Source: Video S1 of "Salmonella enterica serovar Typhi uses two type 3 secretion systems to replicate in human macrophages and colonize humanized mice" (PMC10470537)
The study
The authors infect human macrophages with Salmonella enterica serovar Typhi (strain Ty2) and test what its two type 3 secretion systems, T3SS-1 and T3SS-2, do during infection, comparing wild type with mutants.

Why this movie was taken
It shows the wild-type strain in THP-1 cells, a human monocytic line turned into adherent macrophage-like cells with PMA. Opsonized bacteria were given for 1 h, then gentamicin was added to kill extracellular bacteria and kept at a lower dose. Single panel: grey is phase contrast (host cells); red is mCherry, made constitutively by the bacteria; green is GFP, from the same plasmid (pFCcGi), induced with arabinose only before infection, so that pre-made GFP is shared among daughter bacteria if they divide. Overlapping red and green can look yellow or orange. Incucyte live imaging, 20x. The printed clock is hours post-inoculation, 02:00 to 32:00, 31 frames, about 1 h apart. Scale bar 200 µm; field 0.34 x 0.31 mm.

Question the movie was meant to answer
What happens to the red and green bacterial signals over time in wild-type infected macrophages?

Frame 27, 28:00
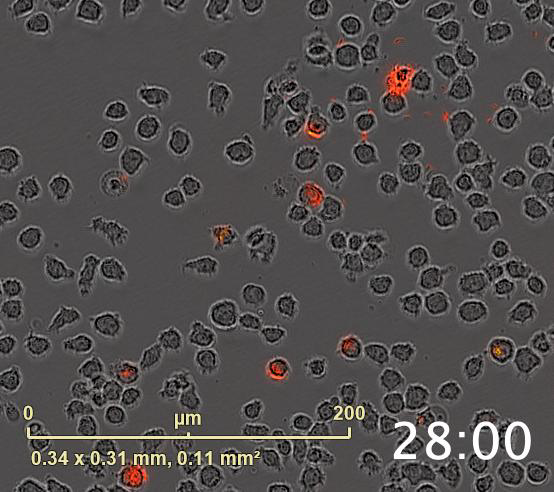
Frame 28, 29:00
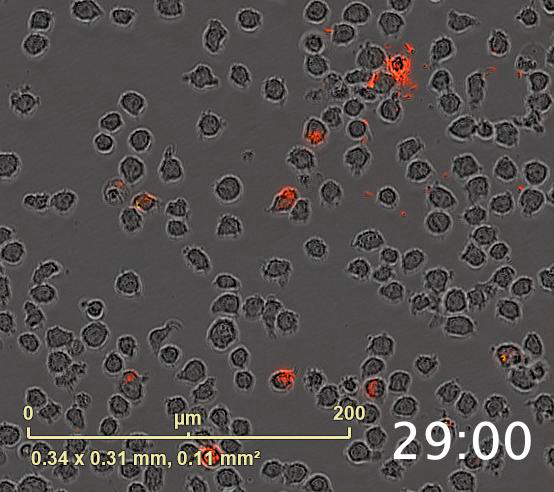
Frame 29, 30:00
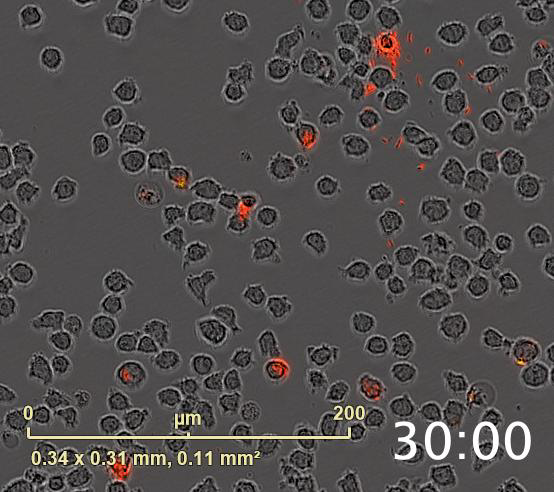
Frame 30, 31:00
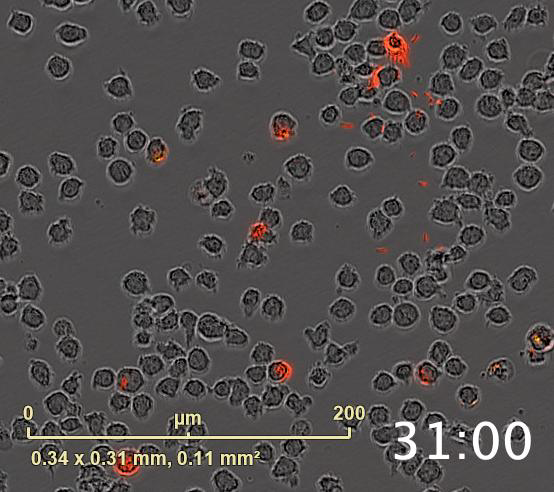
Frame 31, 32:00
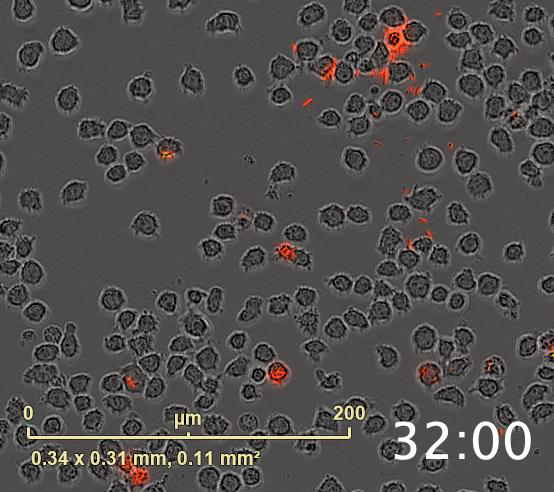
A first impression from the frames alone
Released Typhi stay rod-shaped, well dispersed and repositioned every hour in gentamicin, possibly as live swimmers. Frames: after the host ruptures, separate mCherry rods lie in open space at 28–32 h, in new places and mixed orientations each hour, without obvious fading or settling. Knowledge: gentamicin should kill exposed bacteria, but mCherry is stable and does not report viability; Salmonella can swim if flagellated. Inference: individual orientations fit swimming at least as well as bulk flow. If so, Typhi leaves the dying macrophage alive and motile and briefly tolerates the maintenance gentamicin. Dead bacteria drifting by Brownian motion or convection would look similar at one frame per hour.

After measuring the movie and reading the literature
Typhoid bacteria spill from one failing macrophage
In the last five frames of the film, separate red typhoid bacteria lie scattered around one overloaded macrophage; their spread fits slow drifting better than swimming, and nothing in the film shows whether they are alive.

What is missing comes first: no fast imaging, channel timing, motility mutant, viability dye or supernatant plating covers these hours. Neither swimming nor survival can be tested directly.

What is seen is one event in one of four movies. From 28 to 32 h, separate red rods lie in the medium around one heavily loaded THP-1 macrophage. A detector finds 0-5 free spots per frame before and 13, 11, 18, 6 and 8 after; a stricter one separates less clearly. The spots do not fade. The first reader's picture needs two corrections: the host does not empty but stays bright while red beside it grows, and a few free rods are present earlier and elsewhere.

Most are real bodies. 23 of 31 spots sit on a phase-dark object, against 6% of nearby control positions. This speaks against swimming, provided the channels were exposed seconds apart, which the paper does not state: a swimmer would be displaced or streaked. Likewise 52 of 53 spots in the right half lie within 125 µm of the host, where an even spread would put about 60%. Diffusion with ordinary coefficients covers 54-93 µm in an hour, so drifting is enough.

Several measurements do not help this reading. Eight of 31 spots have no clear phase body. Rod orientation agrees between channels in only 10 of 26, little above chance. The offset was measured within a 4 µm search radius. Most spots lie below the host, but the host is near the top edge, so that is close to expectation and gives no evidence of flow. Shedding could also hide swimmers that left. I put passive dispersal at about 75%; a swimming minority remains possible.

Whether the rods live is open. mCherry is stable and a rod shape can outlast death.

The other three movies show no such cloud, but none has a comparable shedding host, so they are not controls for motility.

The source paper used 20 µg/mL maintenance gentamicin and scored intracellular signal only; Figs 1, 2, S1 and S2 show no free bacteria. The nearest known work, PMC11707872, counts Typhimurium escaped from macrophages under 10 µg/mL gentamicin and says that this dose does not clear them completely. Paratyphi A is motile in epithelial cells (PMC9012535), and Ty2 flagellin is restrained by TviA (PMC7954313).

What remains is a clear single picture of a familiar event. Swimming is not supported, and survival in gentamicin is untested. Plating the supernatant with a viability dye would decide the part that matters.

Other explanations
1. Most rods swimming: about 5-10%. For: mixed angles and new positions each hour. Against: phase and red in place in 23 of 31; 52 of 53 close to the host. A swimming minority is not excluded.
2. Alive but not swimming, within the passive reading: about 35%. For: no fading, red near the host rises. Against: continued shedding and stable mCherry explain both; no viability test.
3. Dead but still rod-shaped, within the passive reading: about 40%. For: 20 µg/mL gentamicin. Against: nothing in the movie either way.
4. Rods carried on moving macrophages: minor; some lie against cells, many in open ground.
5. Artefact of noise or compression: under 3%; phase bodies at 23 of 31 spots against 6% of controls. Stripes beside some rods may be diffraction or compression ringing.
6. Slow convection or medium movement: cannot be excluded, and no directional evidence for it remains. Passive too.

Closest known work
Nearest: PMC11707872 (opened, passages): S. Typhimurium escaping RAW264.7 macrophages, counted in the supernatant under 10 µg/mL gentamicin, with the statement that this dose does not completely eradicate extracellular bacteria; a yjiS mutant escapes earlier and has more flagella. Same: escaped bacteria present in maintenance gentamicin. Differs: serovar, host species, dose, population counts. Left as new here: only a picture of the event around one human THP-1 cell with Typhi; survival is not shown.
PMC9012535 (opened, passages): S. Paratyphi A motile inside human epithelial cells and more invasive after exit; another serovar and cell type.
PMC9414335 (opened, passages): S. Enteritidis exit from macrophages; cites earlier work that flagella may help.
PMC7954313 (opened, passages): control of Ty2 flagellin and motility.
PMC5097160 (opened, passages): time-lapse of S. Typhimurium infection in 20 µg/mL gentamicin; states that pyroptosis releases bacteria.
PMC8546535 (opening only): flagellar heterogeneity and antibiotic tolerance.
A paper on flagella and escape from oncotic macrophages was recalled, searched for and not found.

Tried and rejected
Tracking single rods: identity is lost at 1 h. Phase-correlation registration failed; texture cross-correlation worked only roughly in the THP-1 movies, 0.2-0.5. One-sided plume: 45 of 53 below the host, dropped because the host is near the top edge. Matching rod orientation between channels: 10 of 26, too weak to carry the argument. Host red as a measure of emptying: saturated. Rod length: not used, because red is stored in coarse blocks. Swimming from mixed orientations: not informative, since small rods rotate by Brownian motion between hourly frames (general knowledge).

